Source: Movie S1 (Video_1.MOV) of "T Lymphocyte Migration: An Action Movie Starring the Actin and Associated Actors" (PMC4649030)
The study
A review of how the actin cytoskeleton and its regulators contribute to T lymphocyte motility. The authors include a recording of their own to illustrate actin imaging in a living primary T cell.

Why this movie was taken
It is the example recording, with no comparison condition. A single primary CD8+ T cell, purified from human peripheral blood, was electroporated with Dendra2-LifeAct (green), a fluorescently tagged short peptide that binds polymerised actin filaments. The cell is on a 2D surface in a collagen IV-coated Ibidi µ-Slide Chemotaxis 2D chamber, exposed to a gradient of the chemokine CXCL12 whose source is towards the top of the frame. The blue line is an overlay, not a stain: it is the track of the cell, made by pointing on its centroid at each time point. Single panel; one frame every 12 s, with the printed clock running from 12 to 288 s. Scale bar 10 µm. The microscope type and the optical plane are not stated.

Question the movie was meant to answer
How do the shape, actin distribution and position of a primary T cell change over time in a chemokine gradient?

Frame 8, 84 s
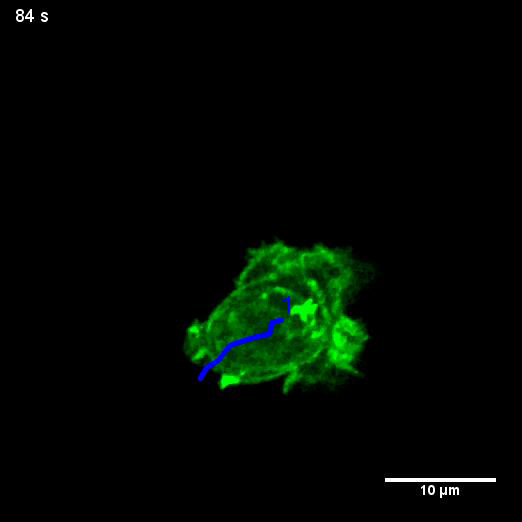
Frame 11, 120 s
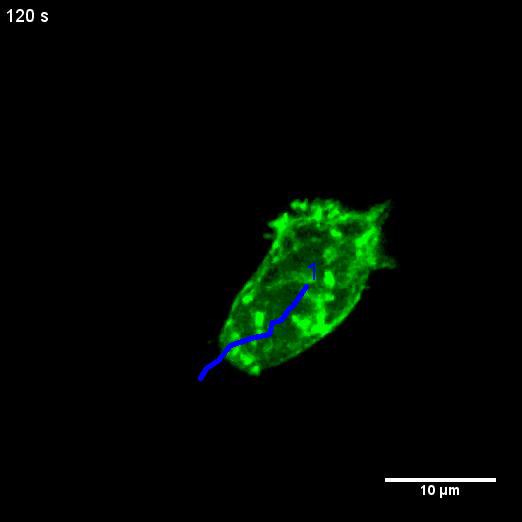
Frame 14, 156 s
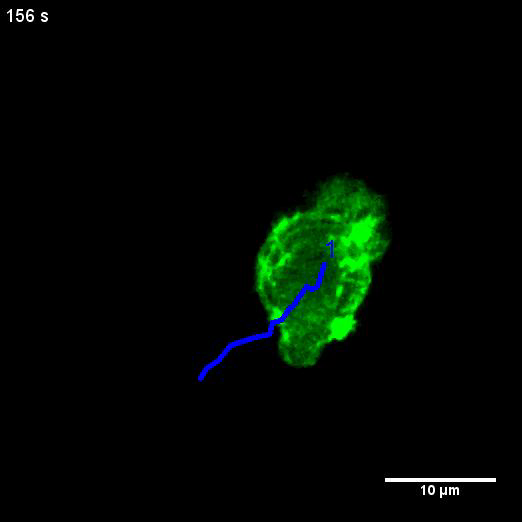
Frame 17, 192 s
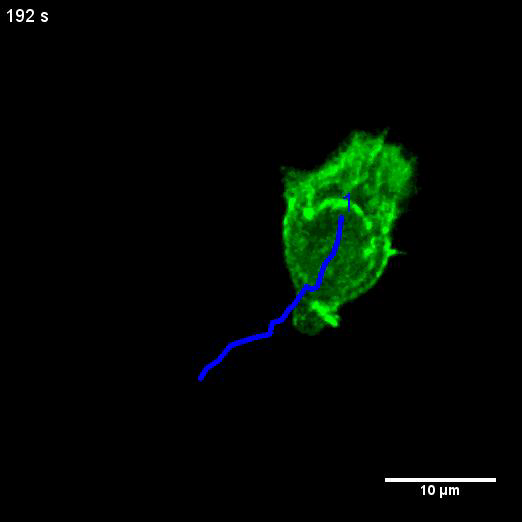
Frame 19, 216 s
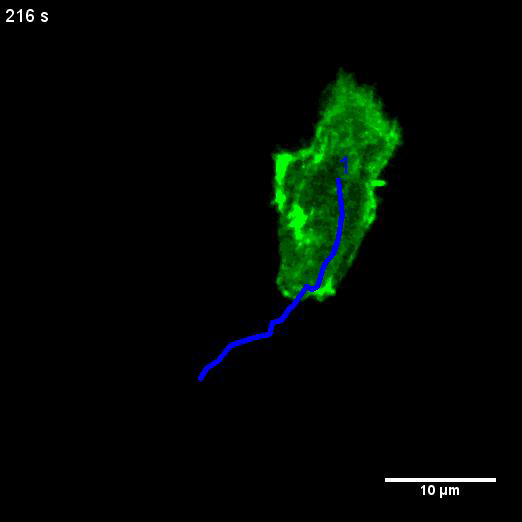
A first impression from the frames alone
One small zone of substrate may host dense actin for about 108 s while the whole cell crawls past it. The notes treat the collapsed-front patch (108 s), the flank patch (132-156 s), its small tag (168 s), the neck bar (180-192 s) and the rear clump (204-216 s) as mostly separate structures. Placed in fixed frame coordinates on the contact sheets, a dense patch or fragment lies within about 3 µm across and 4 µm along the gradient in every frame from 108 to 216 s, while the tracked centroid moves about 12 µm. The same site is inside the cell near the front, then on the flank, then at the neck, then at the rear edge. It fades to a tag or fragments and then becomes dense again. Inference: this could be one long-lived or repeatedly reloaded anchorage, passed from front to rear, rather than several unrelated clumps. Caveat: from 180 s the slow rear occupies this zone, so ordinary rear cortex could coincide with it, and frame-to-frame identity is not proven.

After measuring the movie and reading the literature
No single fixed actin anchor shown under T cell
Bright actin does turn up in the same small part of the field for ten frames as one T cell crawls by, but its outline breaks at least twice and such runs are not rare by chance, so one lasting anchor on the surface is not shown.

A crawling T cell gains traction by coupling its actin to the surface, so a clump that stays put while the cell moves over it would be a candidate foothold. Whether this actin touches the surface cannot be tested here: there is no adhesion marker, no known optical plane, one cell and one frame every 12 s.

The coincidence is in the pixels. In fixed coordinates a dense patch or fragment lies within 2.3 by 4.1 µm in 10 of 10 frames from 108 to 216 s, while the cell's centre moves 10.5 µm. At 168 s it is only a tag of 0.2-0.5 µm2.

One unbroken structure is unlikely. In 2 of 9 frame pairs, 168-180 and 204-216 s, the bright areas barely overlap, whatever box or threshold is used. A third break, 156-168 s, weakens when the box is widened. A constant artificial patch kept its overlap, but a clump elsewhere that looked nearly fixed did not, so lost overlap shows changed outline rather than movement. From 108 to 144 s overlap is good in 3 of 3 pairs, so one clump may lag for about 36 s. Its rearward drift, roughly 70 nm/s, resembles T cell actin flow measured on a non-integrin surface.

Is the place special? The evidence conflicts. For it: of 142 windows none has a larger mean dense area, its overlap is better than most, and its run of ten is rare under shuffling at the loosest threshold, before correcting for choice of site. Against it: a box this size holds a patch in a third to a half of positions, this one was positive from 48 s, and shuffled frames equal the movie's longest run in 2-33% of trials. A box moving near the cell's velocity does better than a fixed one at two of three thresholds.

Whether clumps travel with the cell is undecided. The median matched shift resembles the cell's, but only 6 of 9 pairs, and 30 of 58 for other blobs, lie nearer the cell's step than zero.

From 180 s all four patches lie in the rearmost tenth, where the source expects an adhesive, contractile uropod. The source shows and plots none of this. Substrate-stationary foci under moving amoeboid cells are known in Dictyostelium. A repeatedly reloaded site remains possible; a single lasting anchor is not supported.

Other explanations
1. One unbroken substrate-anchored structure: about 3%. For: 10 of 10 frames in the box. Against: 2 of 9 robust breaks.
2. A repeatedly reloaded site: about 10%. For: top dense area, above-median overlap. Breaks do not exclude it. Against: box positive before 108 s, shuffle frequencies. Substrate contact untested.
3. One clump lagging 36 s (F10-13), unrelated rear actin later: about 50%, compatible with the best explanation. For: 3 of 3 pairs overlap 0.47-0.65 (0.33-0.51 in the widest box); rearward drift about 2.5 µm in 36 s, about 70 nm/s (inferred), similar to the 71 nm/s on anti-CD43 and faster than 17 nm/s on ICAM-1 in PMC5725580. Against: matched shifts for two of those pairs are weak (0.55, 0.57) and point forward; clipped and fragmenting.
4. Ordinary neck or uropod cortex from 180 s: about 70%, compatible. For: 4 of 4 patches lie in the rearmost 4-10% of the cell.
5. Artefact: under 10%. No repeated frames; drift and a plane change at 168 s cannot be excluded.

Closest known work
Nearest, PMC9197732 (opened, passages): a review table listing Dictyostelium ventral foci stationary relative to the substratum during migration, actin dots of 15-20 s average lifetime, and longer-lived stationary paxillin foci. Same: foci fixed to the substrate under a moving amoeboid cell. Differs: small ventral foci with contact imaging, not a clump of up to 7 µm2 in a T cell. What would be left as new is a T cell site kept for 108 s from mid-cell to rear, and that is not established here.
PMC5725580 (opened, passages): LifeAct in migrating T cells; retrograde flow 17 nm/s on ICAM-1, 71 nm/s on anti-CD43; no fixed patch in the passages read.
PMC8666840 (opened, passages): traction and actin waves in Dictyostelium; no matching passage found.
PMC8610420 (not opened, abstract opening): stationary adhesions under migrating Drosophila epithelium.
PMC4649030 (source, opened).
Nine searches showed no title or abstract opening reporting one front-to-rear actin site in a T cell; the search is not exhaustive.

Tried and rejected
Claim that clumps mostly travel with the cell: withdrawn after pairwise counts of 6/9 (5/9 at the smallest template) and 30/58 for other blobs. Zero overlap at 156-168 s: partly box clipping. Three blob thresholds: the run of 10 at the centre survives only at the loosest. Velocity scan: fixed frame not favoured; the difference is slight at the strictest threshold. Shoulder knot F18-23 as natural stationary control: overlap only 0-0.10, so overlap can miss a clump that looks nearly fixed by eye; this weakens zero overlap as proof of movement. Injected patch: overlap control passed; the matcher recovered most injected shifts but had a gross -30 px mismatch. Frame repeats: none.

